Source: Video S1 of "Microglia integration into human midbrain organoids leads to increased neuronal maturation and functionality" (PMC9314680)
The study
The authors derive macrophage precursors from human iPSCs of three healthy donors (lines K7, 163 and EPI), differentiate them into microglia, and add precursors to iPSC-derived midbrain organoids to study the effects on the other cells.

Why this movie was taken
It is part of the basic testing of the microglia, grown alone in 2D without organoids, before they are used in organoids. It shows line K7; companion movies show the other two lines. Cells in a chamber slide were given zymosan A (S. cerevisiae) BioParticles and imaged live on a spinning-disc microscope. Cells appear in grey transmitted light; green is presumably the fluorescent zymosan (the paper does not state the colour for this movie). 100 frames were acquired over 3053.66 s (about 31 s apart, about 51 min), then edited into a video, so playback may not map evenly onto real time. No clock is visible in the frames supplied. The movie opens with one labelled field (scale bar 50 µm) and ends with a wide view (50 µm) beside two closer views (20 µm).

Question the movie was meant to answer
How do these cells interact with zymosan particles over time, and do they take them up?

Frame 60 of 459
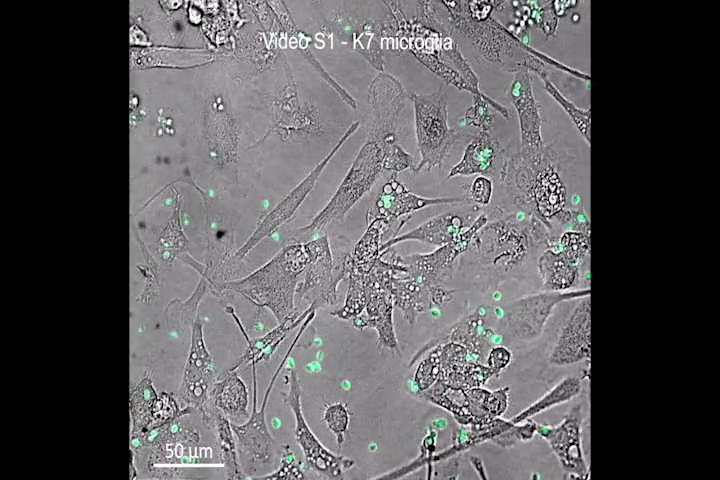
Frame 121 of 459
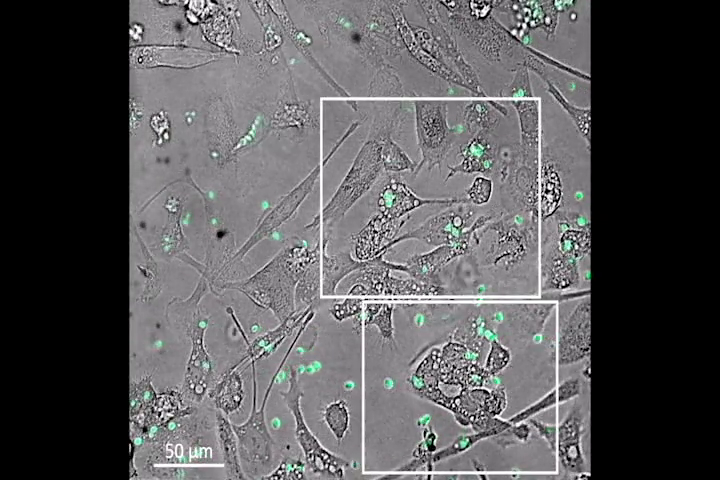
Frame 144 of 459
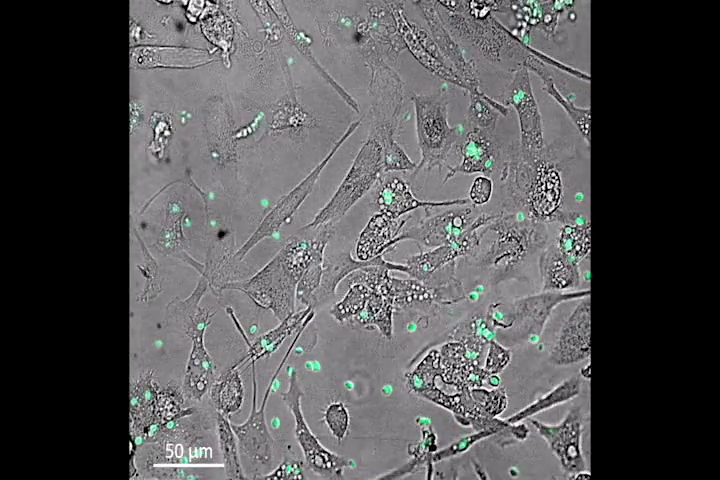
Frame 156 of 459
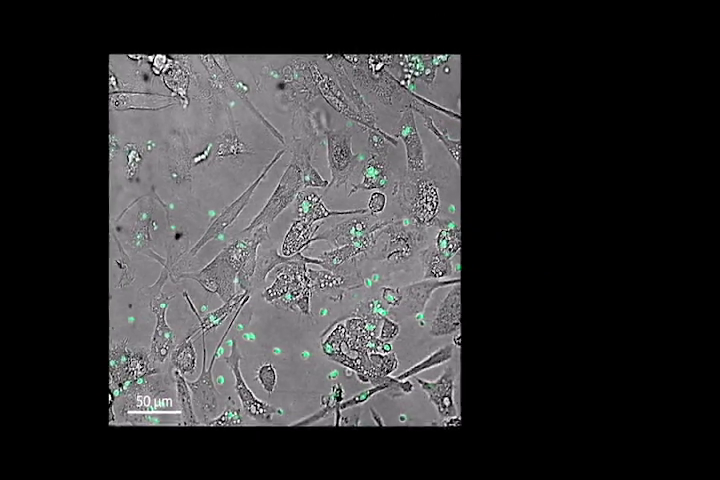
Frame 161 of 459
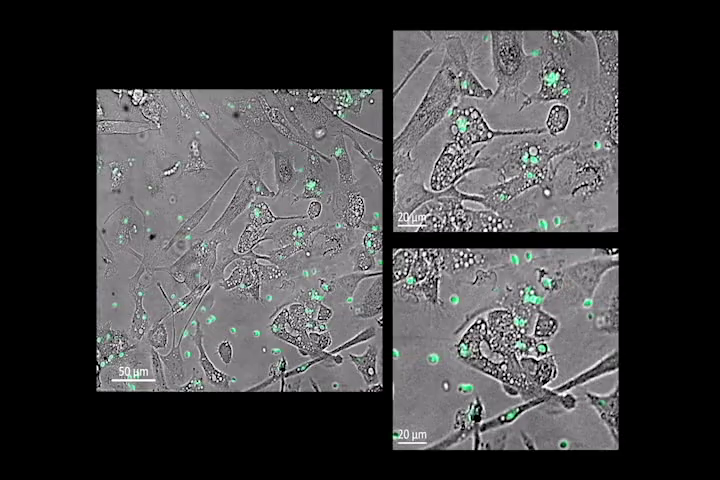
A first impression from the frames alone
Empty ruffles return to nearly the same spot, where dim fluorescent specks lie. A dark loop or ruffle appears in this area near frames 26-52, again near 144-169, and as a ragged tangle near 260-337. No whole particle lies inside it, and a bright particle close by is not taken by it. Very faint fluorescent specks seem to sit in the same area in several intermediate images, and some overlap the late tangle. Inference: small wall fragments, too small to look like prey, may trigger ruffles much larger than themselves, or the membrane there stays locally primed after contact. This could partly explain the 'ruffles without prey' that the notes read as macropinocytosis.

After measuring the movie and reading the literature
One faint speck is ruffled around, then swallowed
In one event, membrane of a human microglia folded up around a faint glowing speck, which ended among the cell's vacuoles; two other ruffle bursts in the same area were not on the speck, others had no measurable glow, and no second case was found in the companion movies.

What cannot be tested comes first. There is no particle-free movie, membrane dye, depth information or sized debris, so whether the speck caused the ruffle is unknown. The positive claim rests on one event.

The first reader saw empty ruffles returning to one place, with faint specks nearby. The specks part holds. After registering the early field to the closer view, one dim spot can be followed across the flat sheet until it comes nearly to rest around frame 262; a second tracker finds it too. Its summed signal is about a tenth of a neighbouring whole particle's, which is saturated. Compression blurs its size and path, its dark dot in transmitted light is clear at only one update, and it is bluer than typical dim objects. It may be a wall fragment, a weakly stained particle or other debris.

For about 23 updates the sheet around it stays quiet. At frame 262 a small fold appears there, spreads to about 20 µm, reshapes at every update and shrinks by frame 352. It is centred within 4 µm of the speck in 13 of 13 updates. The faint signal then sits among vacuoles at the cell edge. So this ruffle was not empty. Full internalization is inferred, not shown.

The claim of return to nearly one spot does not hold. Of three bursts in the area, only this one is on the speck: the loop at frames 28–58 and the arches at 171–187 lie 10–13 µm from the late site and 9–29 µm from the speck. The nearby whole particle was not refused: the granular neighbour wrapped it at frames 307–322.

Specks do not explain empty ruffles in general. Loops at frames 352–402 have no measurable glow. Conversely, of 17 dim tracks starting in quiet surroundings, only this one shows a true onset: 1 of 2 in this movie and 0 of 15 in the companions, although the tracker does find the known case. Many of those tracks are whole particles or lie off any cell, and one apparent onset was a speck drifting onto a refractile body, so the negative is weak. With frequent background ruffling, and a speck that lay close by for about 8 updates without response, chance capture remains a serious rival.

The paper reports only that zymosan is taken up. Ruffle capture by macrophages is already known (nearest; also). What is left as new is a small or dim target meeting a large ruffle in one human microglia.

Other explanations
1. Chance: ruffles are frequent and one swept up a speck. For: ruffles without glow, quiet delay, 1 of 17. Against: onset near and centring on the speck in 13 of 13 updates. 40%.
2. Locally primed membrane. For: 3 bursts in one area. Against: they lie about 10–13 µm from the late site; too few to test clustering. 7%.
3. Compression noise or bleed. Against: persistence, travel, two trackers. It does blur size and path. Under 5%.
4. Debris snagged on the speck, not a ruffle. For: S2 has feathery debris. Against: growth over about 6 updates, reshaping at each, shrinkage at the cell edge. 5%.
5. Identity of the speck: whole but weakly stained or out-of-focus particle, or autofluorescent debris, 40% against wall fragment. Its blue/green ratio is 0.87–0.93 against about 0.5 for the bright particle; other dim objects have medians of 0.67–0.81, so it is bluer than typical.

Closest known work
Nearest: PMC7948798 (opened, passages): macrophage ruffles roll over complement-opsonized red cells, form cup-like structures and may retract. Same: ruffle capture of a particle. Differs: whole red cells, mouse macrophages. Left as new: a target much dimmer than a whole particle, in human iPSC microglia, n = 1.
PMC3931709 (opened, passages): Cryptococcus taken up by 'zipper' or ruffle-dependent 'trigger' modes (24–36% trigger-like). Same: ruffles around a fungal target. Differs: fixed EM, whole yeast, peritoneal macrophages.
PMC4636388 (opened, passages): ruffling and macropinocytosis in MARCO-expressing CHO cells without prey. Same: empty ruffles. Differs: cell type, no fungus.
PMC5500631 (abstract opening only): beta-glucan size changes dendritic-cell cytokines; no ruffles.
PMC8355319 (abstract opening only): macropinosomes from several ruffle shapes; no particle.
Eight searches gave no live imaging of large ruffles on sub-particle zymosan debris in microglia.

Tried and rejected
First dim-peak search used wrongly cropped main panels and missed the known case; rerun with correct panels as a positive control, which found it. S3 onset hit at f665 rejected by eye. Automatic ruffle-onset list dominated by cell edges and low contrast in S2; used only for candidates. Temporal-median map spoiled by the white box at f91–141. First scale match failed. Clustering of ruffle sites against chance not tested: 3 bursts are too few.

